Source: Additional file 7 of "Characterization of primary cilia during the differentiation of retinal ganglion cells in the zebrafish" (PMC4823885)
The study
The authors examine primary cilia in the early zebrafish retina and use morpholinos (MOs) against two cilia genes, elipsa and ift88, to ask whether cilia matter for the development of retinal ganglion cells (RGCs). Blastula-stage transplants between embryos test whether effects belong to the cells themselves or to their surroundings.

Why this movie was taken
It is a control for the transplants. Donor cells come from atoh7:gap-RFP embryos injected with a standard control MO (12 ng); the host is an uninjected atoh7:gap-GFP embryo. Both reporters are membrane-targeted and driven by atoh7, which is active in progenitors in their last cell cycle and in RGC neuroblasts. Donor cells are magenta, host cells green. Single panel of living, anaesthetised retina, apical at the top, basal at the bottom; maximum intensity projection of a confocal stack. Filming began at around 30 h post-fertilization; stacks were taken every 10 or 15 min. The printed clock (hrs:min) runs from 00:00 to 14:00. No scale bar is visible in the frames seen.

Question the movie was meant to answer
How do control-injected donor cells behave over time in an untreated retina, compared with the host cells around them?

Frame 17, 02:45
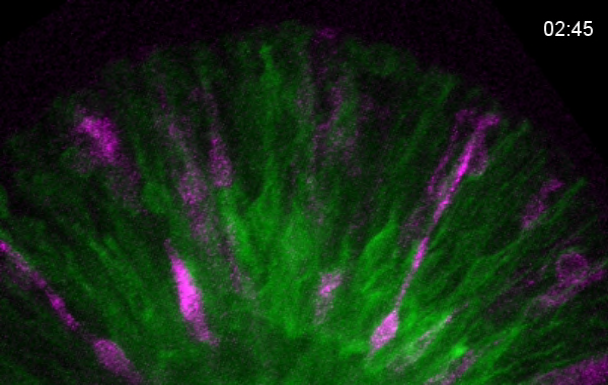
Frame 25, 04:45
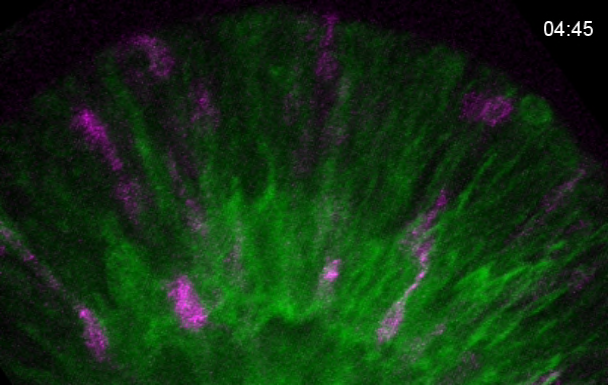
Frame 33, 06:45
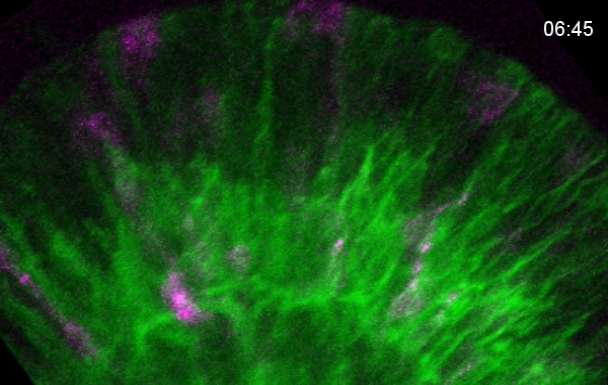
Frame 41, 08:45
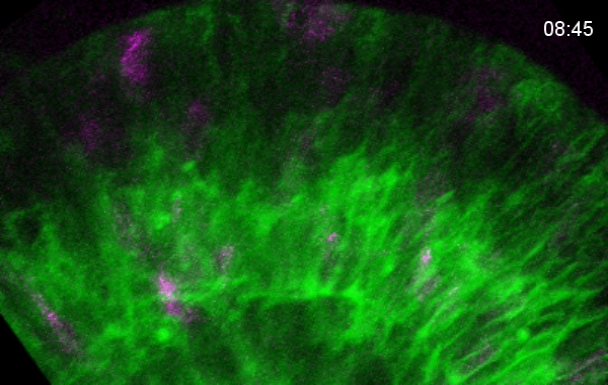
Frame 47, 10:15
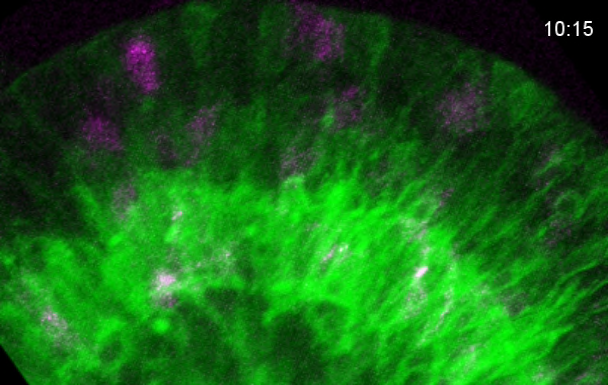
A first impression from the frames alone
A donor soma climbs to the apical surface and remains there for hours as one cell, without visible division. Seen: an elongated donor profile climbs between about 04:00 and 05:00, becomes a compact apical body, looks brighter around 07:15, then draws out basally without ever appearing as two cells. Known: premitotic nuclei climb apically, but usually then divide; in other work photoreceptor precursors move basally and return apically, and the atoh7 reporter also marks photoreceptor precursors. Inference: this may be a postmitotic photoreceptor precursor on its return trip rather than a progenitor entering mitosis. A division along the viewing axis, or between stacks, could be missed.

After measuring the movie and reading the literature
Likely young photoreceptor returns to retinal surface, stays
In a control zebrafish retina, one labelled cell body climbs to the outer surface, probably after an earlier slide inward, and stays there for at least nine hours with no visible division, most likely as a young cone photoreceptor taking up its normal place.

This rests on one cell. The tests that would settle its fate and cell-cycle state (crx, a nuclear label, the z-stacks) cannot be run on this file.

The first reader saw a control donor cell body climb to the apical surface at about 04:00-05:00 and stay as one profile. The pixels bear this out. The soma climbs between frames 22 and 25 to the apical edge and remains there in every frame to the end: at least 9.25 h, longer than claimed. A neighbour on its right also shifts apically by about 48 px then, but stops below the surface, and the left donor does not follow, so drift is an unlikely cause.

The movie also holds an earlier leg that the reader missed. What appears to be the same soma is fairly apical at 00:00, sinks until about 02:00, then turns back, with an apical endfoot in line. Other donor cells overlap it at about 02:15-04:00, so that link is inferred.

Did it divide? A donor cell to its left is the positive control: it rounds at 02:00-02:30 and two bodies are visible by about 03:30. The target never does this. But it widens at 07:00, has a faint haze beneath it at 05:00-06:45, and its signal nearly triples, although another apical cell brightens too. A rim-to-centre test was uninformative. In Additional file 6 an apical profile that rounds at about 03:00 looks like one body for some 3.5 h before resolving into two. 'No visible division' is right; 'no division' is not established.

The most likely reading is a young cone photoreceptor returning to its layer. The source paper says atoh7:gap-RFP marks cones as well as ganglion cells, and its SoFa1 movie shows an apical RFP peak overlapping crx. Whether this cell was postmitotic cannot be told: committed photoreceptor precursors can still divide.

The paper does not describe this cell in the passages read; Additional file 7 has a short legend and no montage. The behaviour is known: mouse photoreceptor nuclei make repeated apical returns, and a zebrafish preprint on bidirectional migration is cited in a check, though I could not open it. Long-lived apical donor somata occur in 2 of 5 other movies; the full single-cell path in none.

Verdict: a real, ordinary event; fate probable, cell-cycle state unknown, mechanism untested.

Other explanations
Probabilities overlap, since rival 1 is compatible with photoreceptor identity. 
1) Apical mitosis hidden in the projection, both daughters staying apical (about 35%). For: fast climb, compact body at f26-28, lateral widening at f34, signal nearly tripling, haze below at f26-33. In Additional file 6 an apical donor profile that rounds at about 03:00 looks like one body for about 3.5 h and resolves into two at about 06:30. Against: no rounding then two bodies, which this movie does resolve in the left donor; slow brightening is not what simple splitting of membrane gives. 
2) Progenitor, bipolar or inhibitory cell paused apically (about 15%). Against: horizontal and amacrine cells first move to the middle of the retina (PMC9208757, opened; PMC4529032, abstract only). 
3) Drift, focus or identity swap (about 5% for the climb itself; about 25% for the earlier basal leg). For: the right-hand neighbour also moves about 48 px apically at f22-25, and somata cross at f15-22. Against: the target moves further, and reaches the surface; the left donor does not follow; the endfoot shifts only about 25 px over f6-23.

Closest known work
Nearest opened: PMC8356022 (opened): mouse photoreceptor nuclei make repeated rapid apical translocations and slower basal shifts; it also states, citing Suzuki 2013, that zebrafish rod and cone somata can lie basal to the nascent outer nuclear layer. Same return; different species and stage, and there with identified photoreceptors. 
PMC9208757 (opened): zebrafish; states that atoh7:RFP labels photoreceptors and RGCs, describes bidirectional migration of horizontal cells, and lists Rocha-Martins et al. 2021 bioRxiv, 'Bidirectional Neuronal Migration Coordinates Retinal Morphogenesis by Preventing Spatial Competition'. That preprint was not found in the searches and not opened; that it (later Nature 2023) shows zebrafish photoreceptor precursors moving basally and returning is background knowledge only. 
PMC7679139 (opened): zebrafish Ath5+ progenitors translocate more basally than Ath5- sisters; passages read do not treat photoreceptor return. 
PMC5249142 (opened): late committed photoreceptor precursors still divide; supports rival 1. 
Left as new: nothing beyond one more unmarked example.

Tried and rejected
Backward nearest-peak tracking from f25 locked onto the apical endfoot; used only for endfoot position. Rim-to-centre contrast did not separate the known rounded cell from the target, so it gives no evidence against mitosis. Integrated signal as a test of cell number or reporter build-up rejected: fixed threshold, rising background, depth, and a similar rise in another apical ROI confound it. Segmentation of the positive control merged with or jumped to its basal neighbour outside about f15-18, so only f15-16 shape values and the pictures are used. An earlier draft said that no neighbour climbs with the target; the peak list shows that one partly does, and this is corrected. No micrometre conversion: no scale bar.

